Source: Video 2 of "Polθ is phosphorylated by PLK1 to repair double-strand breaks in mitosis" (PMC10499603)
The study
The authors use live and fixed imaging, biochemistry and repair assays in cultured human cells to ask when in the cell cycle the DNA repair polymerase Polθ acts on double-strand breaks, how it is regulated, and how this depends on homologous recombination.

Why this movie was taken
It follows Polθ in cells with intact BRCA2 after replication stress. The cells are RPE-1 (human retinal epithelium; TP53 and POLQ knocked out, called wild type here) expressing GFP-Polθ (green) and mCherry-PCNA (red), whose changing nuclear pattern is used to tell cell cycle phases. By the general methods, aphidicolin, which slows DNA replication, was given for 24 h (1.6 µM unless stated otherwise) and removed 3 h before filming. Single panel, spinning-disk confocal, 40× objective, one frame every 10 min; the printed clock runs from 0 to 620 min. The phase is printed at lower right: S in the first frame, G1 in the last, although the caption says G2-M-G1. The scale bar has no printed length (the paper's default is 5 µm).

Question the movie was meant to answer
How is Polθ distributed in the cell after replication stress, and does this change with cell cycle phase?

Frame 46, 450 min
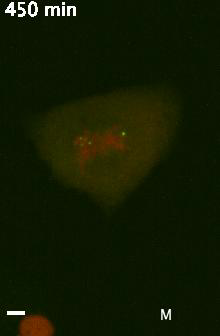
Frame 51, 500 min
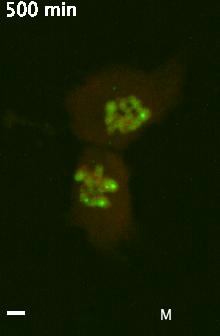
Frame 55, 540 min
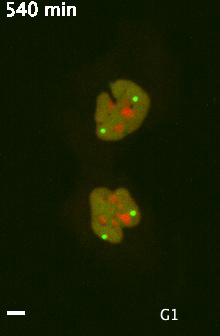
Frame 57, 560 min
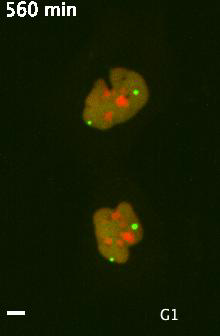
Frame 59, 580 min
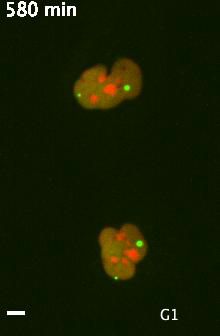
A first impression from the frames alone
Position of Polθ foci on the metaphase plate may predict which daughter foci persist. At 450-470 min foci sit at the two ends of the plate: a cluster of small ones at one end and one dominant focus at the other. At 510 min each daughter again has one focus toward each of these sides. In both daughters the focus on the side of the former single strong focus persists to 620 min, and the one on the side of the former cluster fades by 610-620 min. If lineage follows position, each daughter inherited one product of each lesion group and the fate was set before division. This would be stronger evidence for sister-related lesions than equal number alone. The link across 470-500 min is inference, since foci are not followed continuously and the chromatin rotates.

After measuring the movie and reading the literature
Metaphase repair-spot position does not demonstrably predict daughter spots
After one cell division, one bright Polθ spot stays and one shrinks away in both daughter nuclei, but the 10-minute filming gap is too long to trace either spot back to an end of the metaphase plate, so a link between position and fate is untested.

The test that this idea needs cannot be run: no focus can be followed without a break from metaphase to G1 in a movie with one frame every 10 minutes. The claim that plate position predicts which daughter body lasts is therefore untested, and it rests on one division.

What is seen. Polθ marks lesions on mitotic chromosomes and later forms large bodies in G1 nuclei. From 450 to 470 min a dominant focus sits at the right of the plate and a group of dimmer ones at the left. In 2 of 2 daughters a right body stays bright to 620 min while a left body shrinks and is gone by 610 min. The steady companions and the flat nuclear signal argue against bleaching or loss of focus of the whole nucleus.

What breaks the link. At 480 min the left foci are together brighter than the right, the reverse of metaphase. At 510 min the lower daughter holds two doublets and the upper an extra focus. Matching foci by rotation supports the proposed sides in the upper daughter. In the lower one, an in-plane turn of about 105 degrees fits better if the foci exchange sides (6.5 against 17 pixels), while a flip out of the plane rescues the proposed match (7.3 pixels).

Other movies. None of the four opened can test position. Sister nuclei hold unequal numbers of bodies in 3 of 3 other divisions with bodies, and some bodies appear only after mitotic exit, so a G1 body need not continue a mitotic focus.

Alternatives. With two bodies in each daughter, matching sides in one division is a coin toss. In 6 of 6 daughters with several bodies, the body that is largest early is also the last or strongest left. I do not lean on this. In the upper daughter here the early difference is near zero and reverses at 540 min in some measurements; in Video 3 the order of two bodies reverses from 770 to 790 min, and a small body lasts about as long as middle-sized ones; in Video 6 the gap is ten minutes. Size could also come from the lesion itself. What sets a body's lifetime is untested.

The paper reports Polθ bodies, their resolution in G1 and a wide spread of lifetimes. In the text and figures examined it does not pair sister bodies or map plate position. Symmetrical 53BP1 bodies in sister cells are already described. What would be new is shared lifetimes of sister Polθ bodies. The near-synchronous shrinkage of the two left bodies is the one hint for it, in a single pair. Imaging in three dimensions every minute through many divisions would decide.

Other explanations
R1. Reader's reading: each lesion group gives one product to each daughter and its fate is set before division. For: two bodies in 2 of 2 daughters, near-synchronous loss of the two left bodies, upper sides fit. Against: brightness order reverses at 480 min, doublets at 510, lower link favours a crossing in the plane, unequal body numbers in 3 of 3 other divisions, n=1. About 15% as a whole.
R2. Some G1 bodies form or come into view at mitotic exit, so are not the mitotic foci continued. For: in Video 3 one daughter goes from 1 to 4 visible bodies at 710-730 min; in Video 6 an extra body appears at 280 min. Against: focal plane could explain it. About 45% that it contributes; overlaps with the others.
R3. Foci trailing in anaphase on lagging or fragmented DNA. At 490 min the left foci lie on the facing sides of both daughters, off the chromatin. Whether they become the fading bodies is untested. About 20%.
R4. Fading is an imaging artefact: bodies shrink gradually while companions do not. Below 7%; local movement out of focus at the nuclear edge is not fully excluded.

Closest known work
Nearest opened: PMC5751214 (passages), a review stating that 53BP1 bodies at mitotic exit are frequently symmetrical in the two daughters, that MDC1 foci pass from mitosis to daughters, and that TopBP1 mitotic foci transition into 53BP1 bodies. Same: lesion products in both daughters. Left as new: only whether sister Polθ bodies share lifetimes, which is untested here.
PMC10499603 (opened): same movie; G1 bodies and lifetimes, no sister pairing or position found.
PMC10307639 (passages): CIP2A-TOPBP1 clusters micronuclear fragments so one daughter inherits them; asymmetric, from micronuclei.
PMC12661054 (passages): CIP2A-TOPBP1 recruits Polθ in mitosis; no daughter tracking in the passages found.
PMC4479605 (passages): 53BP1 radiation foci tracked over generations; no sister-focus pairing in the passages found.
PMC8500226 (Polθ and broken chromosome segregation, cited): not in the open collection.

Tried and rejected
Bleaching or whole-nucleus defocus: rejected. Linking by brightness: fails, since the order reverses at 480 min and G1 bodies saturate. Rigid-rotation linking: upper favours keep, lower favours swap in the plane and keep with a flip. Early size as a firm predictor of lifetime: my first version leaned on it too much; a same-measure retest weakens it in the upper daughter, and Video 3 gives size reversals. Equal body number as a rule: 0 of 3 other divisions. First tracker lost the upper-left body at the nuclear edge from 580 min; re-measured at checked positions. Automatic detection in Video 6 picked up the printed phase label; seeded tracks used. Video 4 is uninformative here.

